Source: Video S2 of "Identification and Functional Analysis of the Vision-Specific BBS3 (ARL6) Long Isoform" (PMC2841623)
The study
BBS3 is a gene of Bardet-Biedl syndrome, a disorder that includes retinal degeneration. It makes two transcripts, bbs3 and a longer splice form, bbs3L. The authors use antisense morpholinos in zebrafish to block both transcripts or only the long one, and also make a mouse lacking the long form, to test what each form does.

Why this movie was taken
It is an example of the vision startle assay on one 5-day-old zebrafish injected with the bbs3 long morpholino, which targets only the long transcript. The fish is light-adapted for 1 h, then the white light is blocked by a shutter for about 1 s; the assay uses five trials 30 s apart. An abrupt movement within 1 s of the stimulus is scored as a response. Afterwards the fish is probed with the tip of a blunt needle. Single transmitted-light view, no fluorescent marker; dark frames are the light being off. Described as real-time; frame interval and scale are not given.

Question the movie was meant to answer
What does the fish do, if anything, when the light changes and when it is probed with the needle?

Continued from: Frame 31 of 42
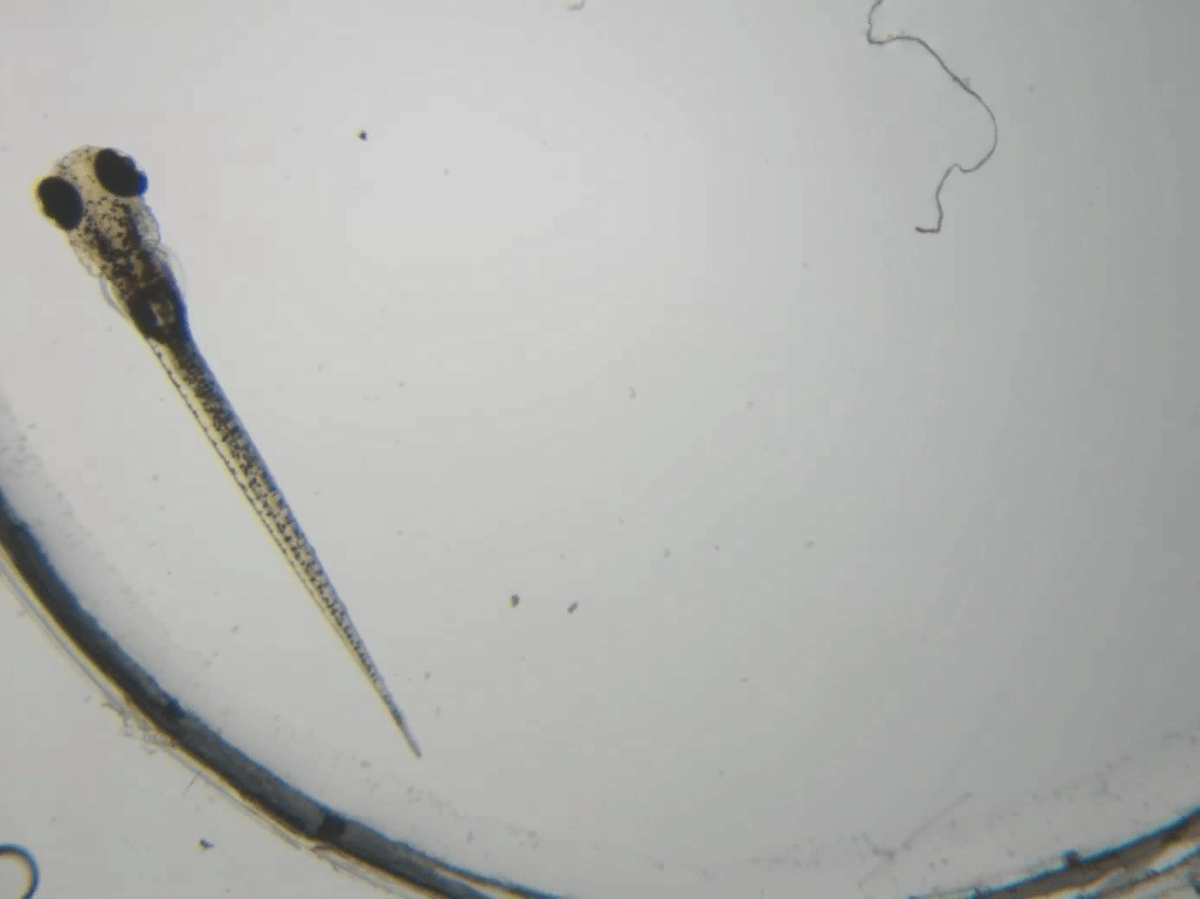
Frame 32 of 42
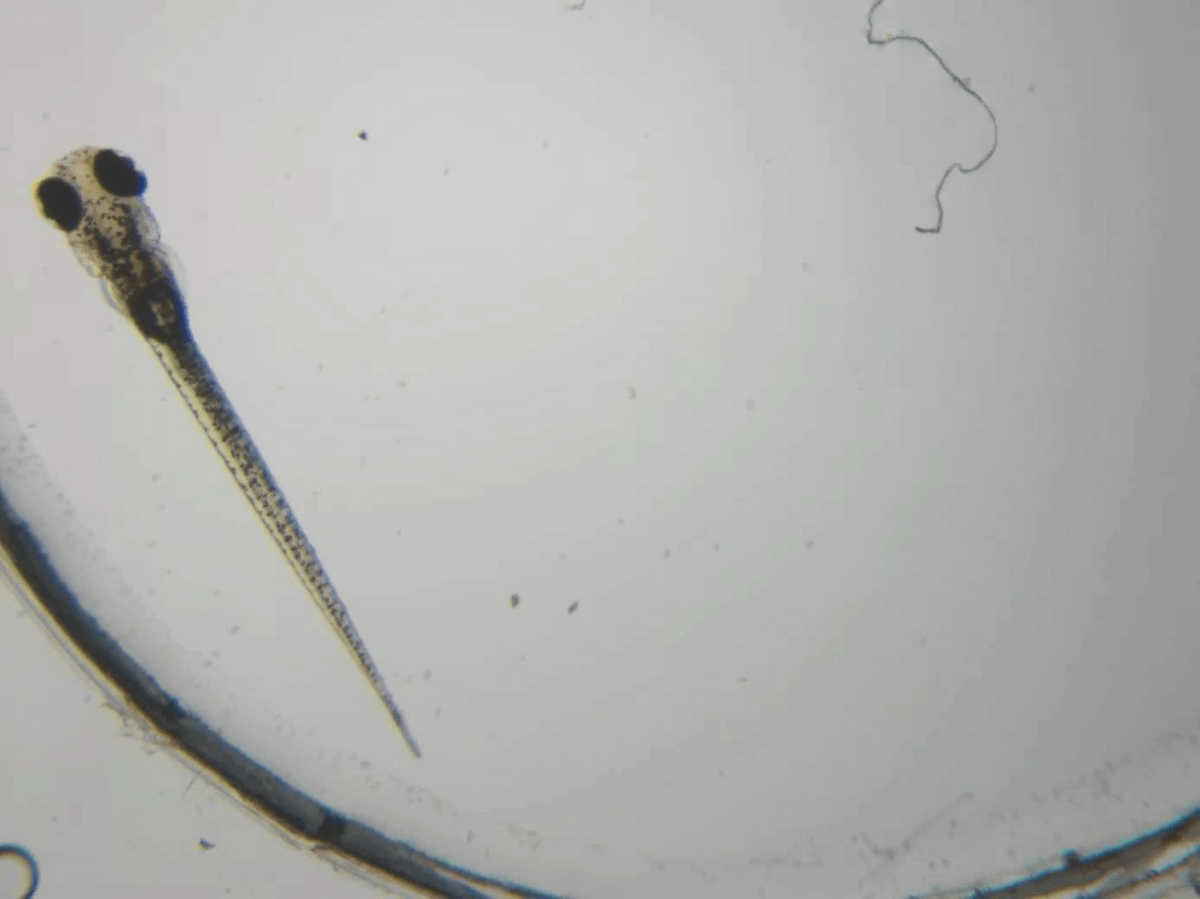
The larva has settled after its slight head movement: its trunk stays straight, its tail tip and heading are the same, its pectoral fins remain folded back along the body, and both eyes hold their angle. The spinal swimming circuits therefore show no sign of a bout. The oculomotor neurons are probably still holding gaze, since there is no new saccade and no drift.

The light is on and steady and no needle is present, so neither the retina nor the touch neurons meet a new stimulus. The fish is by now well past the dark pulse, so continued rest says little more about vision than the missed response already did. The touch test is still needed to show that this quiet fish can make an escape.

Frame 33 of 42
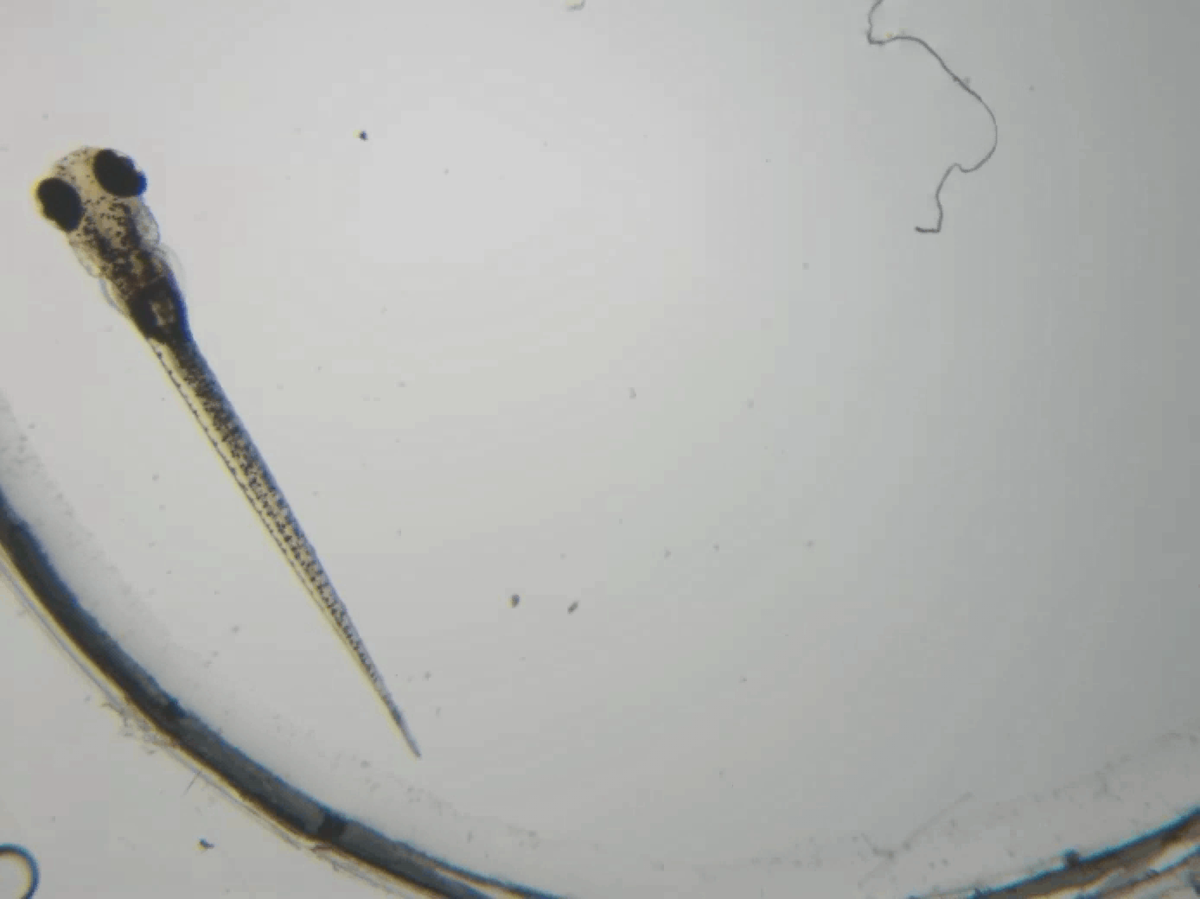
The larva stays at rest: its trunk is straight, its tail tip and heading are unchanged, and its pectoral fins and both eyes keep their angles. The spinal swimming circuits therefore show no sign of a bout, and the oculomotor neurons are probably still holding gaze as before.

Both frames are lit, and the slightly brighter field in the second is too small a change to count as a light-off stimulus, since it could come from the camera or compression. The retina is not visibly challenged here, and no needle has reached the skin. This stillness adds nothing for or against a visual defect from bbs3L loss. It does leave the fish in the same quiet, upright posture, so an abrupt bend at the coming touch would be easy to separate from spontaneous swimming.

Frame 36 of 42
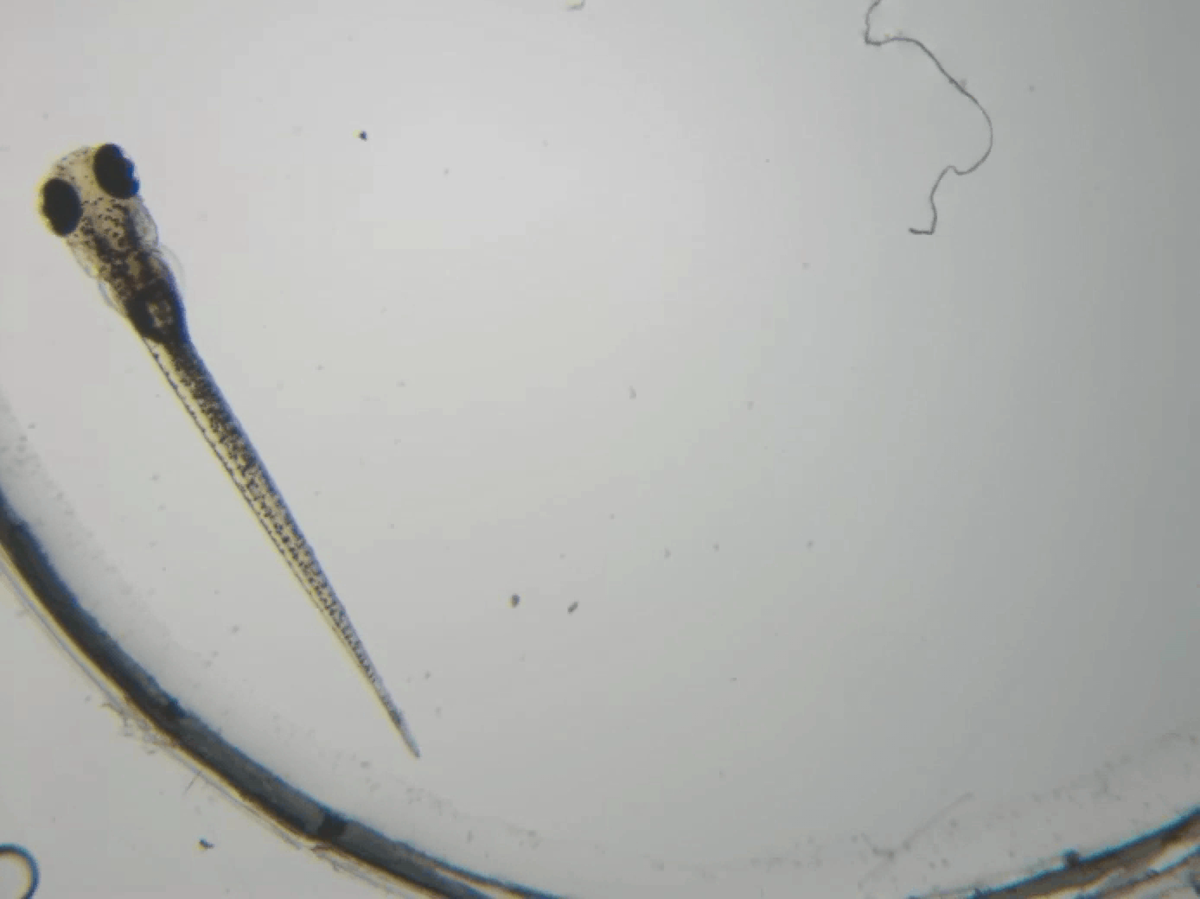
The larva makes a second eye movement while its trunk motor system stays quiet. Both eyes keep their leftward gaze through frame 35, and by frame 36 both have rotated toward the fish's right, with head, pectoral fins and tail tip in place. The conjugate turn, opposite to the first, fits a saccade. Hindbrain bursts probably now drive the right lateral and left medial recti while their antagonists relax. In other work, larvae alternate leftward and rightward saccades spontaneously, so this supports the earlier reading and shows that the fish can move its eyes both ways.

No dark frame or needle is visible, so neither light-off nor touch can be named as the trigger. Slight water movement is possible, since a suspended thread shifts over the same step. The turn therefore does not show that the retina works without bbs3L, and whether the spinal escape circuit can drive the trunk remains untested.

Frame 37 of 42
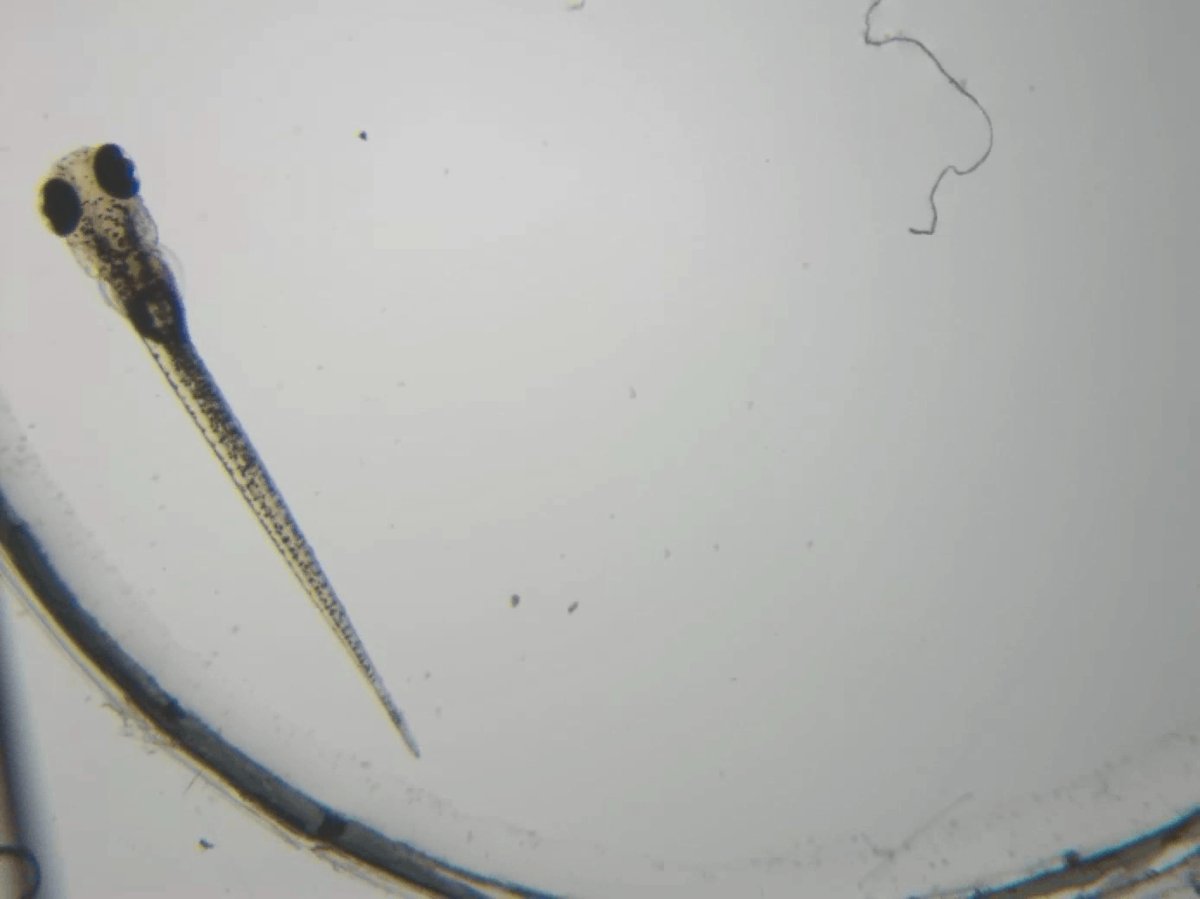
The larva stays at rest as the touch phase probably begins. A dark, blurred shaft has appeared beyond the well wall on the fish's left, level with its tail, and is most likely the needle being brought in above the focal plane. It has not reached the skin, so trigeminal and spinal touch neurons have not been excited by contact. The trunk stays straight, the tail tip is in place, and both eyes hold their new rightward angle, so gaze-holding neurons are probably sustaining the second saccade as they did the first.

In other work, a looming dark object can trigger an escape through the retina and tectum. The lack of reaction here would fit poor vision after bbs3L loss, but the shaft is still small, peripheral and outside the well, so a sighted larva could ignore it too. Contact will be the informative test of the escape circuit and trunk muscle.

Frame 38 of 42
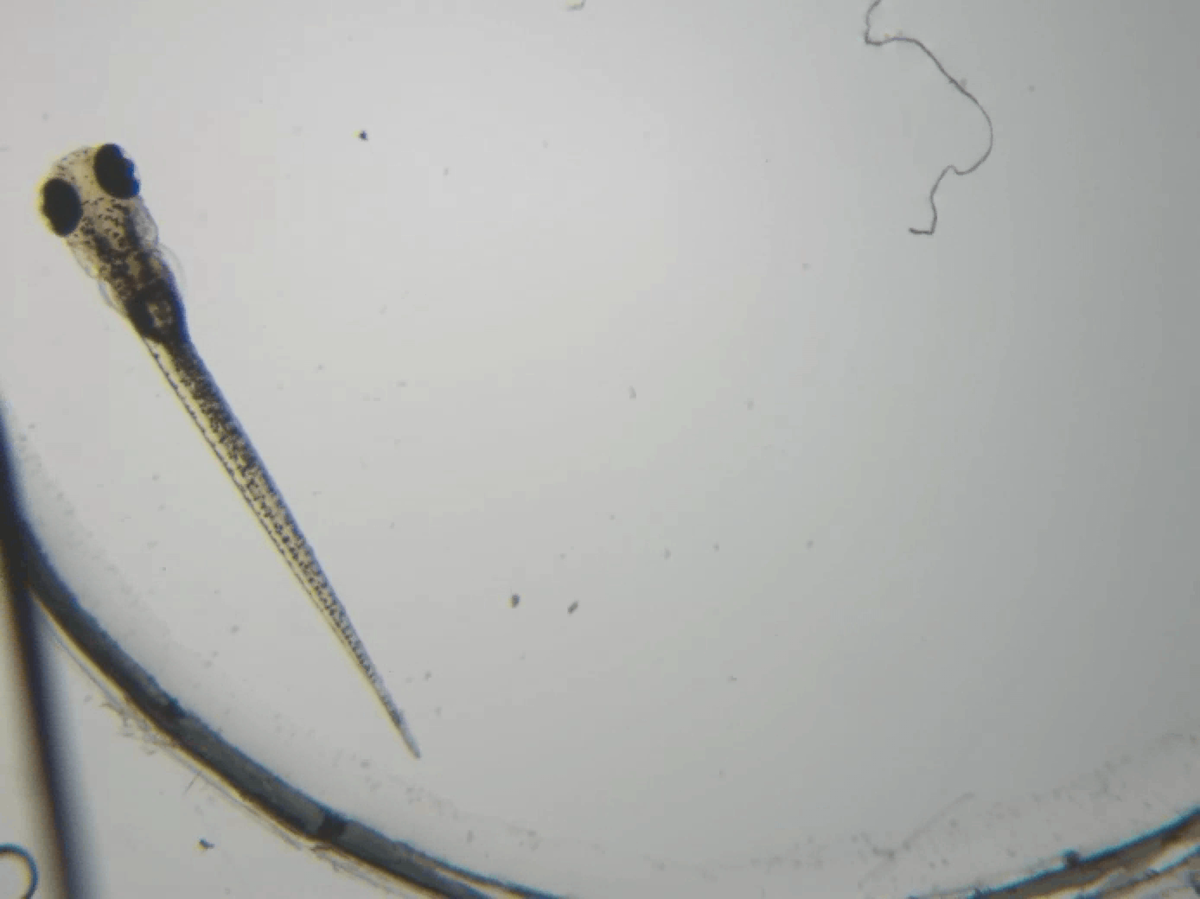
The larva still rests as the needle comes nearer: the shaft now extends further toward the head end and overlies the well wall on the fish's left, but a clear gap separates it from the skin. The touch neurons have therefore had no contact to report. The trunk stays straight, the tail tip is in place, and both eyes keep their rightward angle, so no bout or new saccade is evident.

Lateral-line hair cells could in principle sense the approach through water flow, but the suspended thread has not shifted, so the needle has probably not stirred the water appreciably. Vision is the likelier route for early detection. The larger shaft on the left makes the absence of avoidance slightly more suggestive of poor vision after bbs3L loss, yet it is still weak evidence, because a sighted larva may ignore a slow object at the edge of its view.

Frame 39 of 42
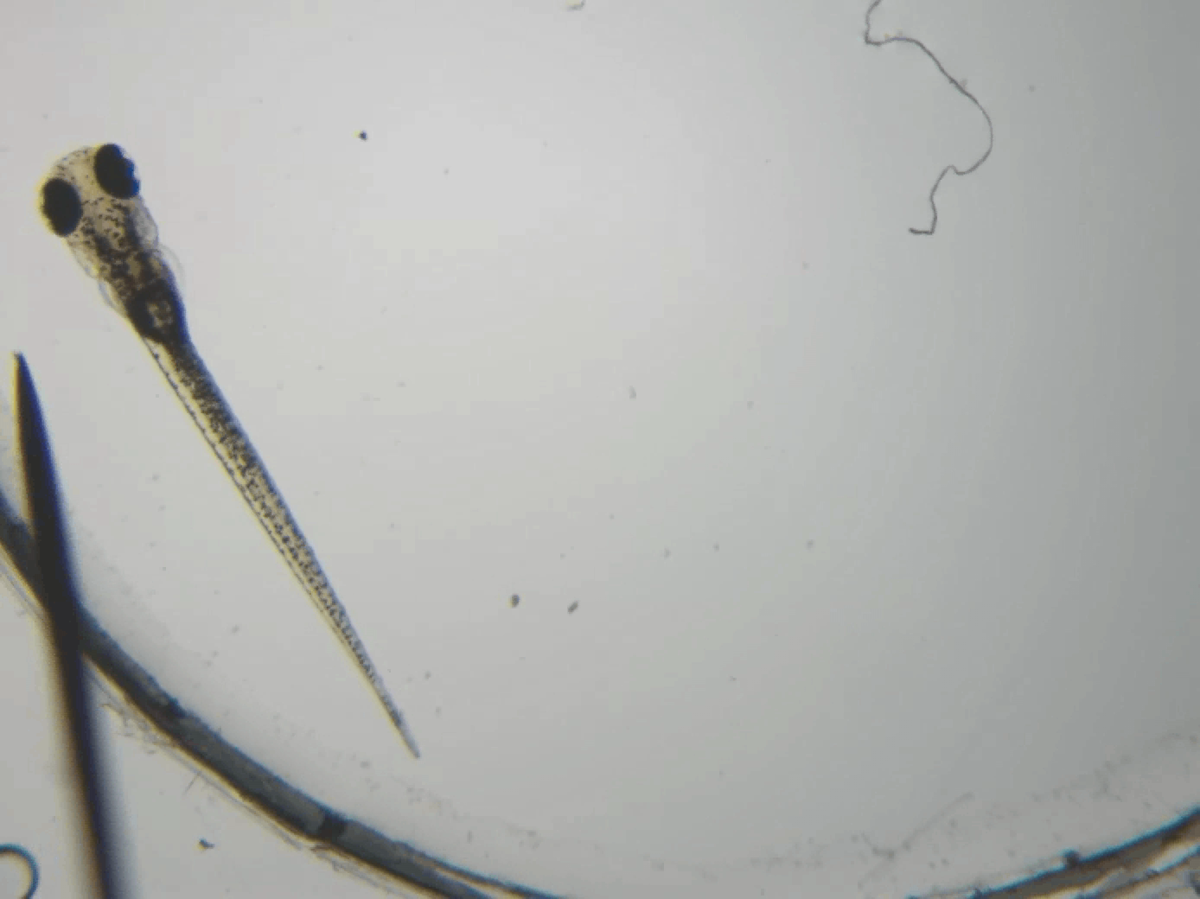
The larva stays at rest although the needle has now entered the well on its left. The tip is level with the front of the swim bladder and the tip of the left pectoral fin, still about a seventh of a body length from the skin, so touch neurons have not been excited by contact. The trunk and tail stay straight, the pectoral fins do not sweep, and the eyes keep their rightward angle, which gaze-holding neurons probably sustain.

The suspended thread is unmoved, so any water flow reaching the lateral-line hair cells is probably weak. The needle is a larger visual stimulus than before, and the lack of avoidance fits poor vision after bbs3L loss. However, it lies behind and to the left, toward the rear of the left eye's field, where a thin object might drive little tectal response even in a sighted larva. The escape circuit therefore remains untested by touch.

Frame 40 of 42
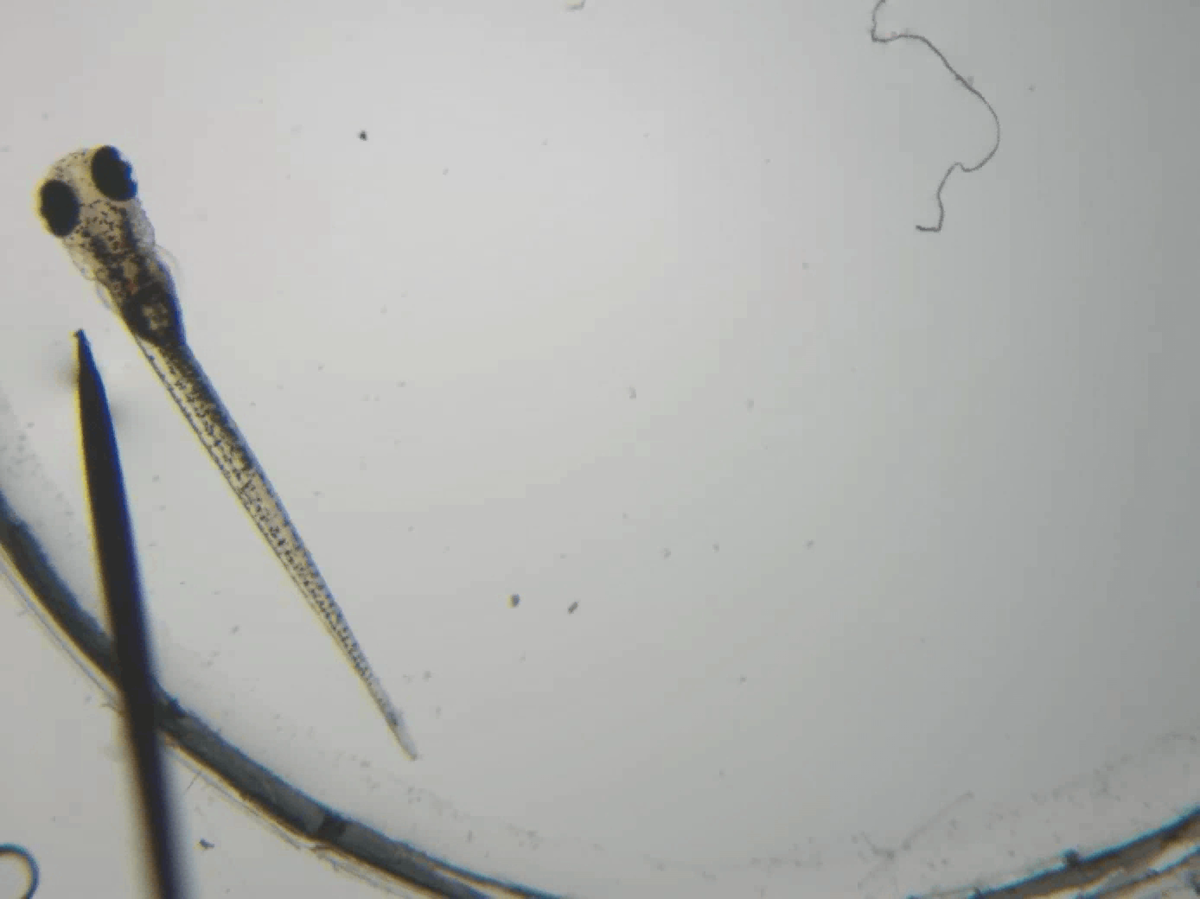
The larva still makes no escape, although the needle tip is now close to its left flank, level with the front of the swim bladder, with a gap of about 6% of body length. No skin contact is visible, so touch neurons have probably not fired to contact.

The fish has shifted very slightly toward its left without bending its trunk, and the pale tail fin looks a little broader, which fits a slight roll. The suspended thread also drifts, in the opposite direction, so this is probably passive movement in disturbed water rather than muscle contraction. The faint distortion beside the tip suggests that the needle is now breaking the water surface.

That flow could deflect lateral-line hair cells, but it was evidently too weak to recruit the Mauthner and related reticulospinal neurons. The nearer needle is a stronger visual cue, so the lack of avoidance still fits poor vision after bbs3L loss. A motor defect remains possible until contact.

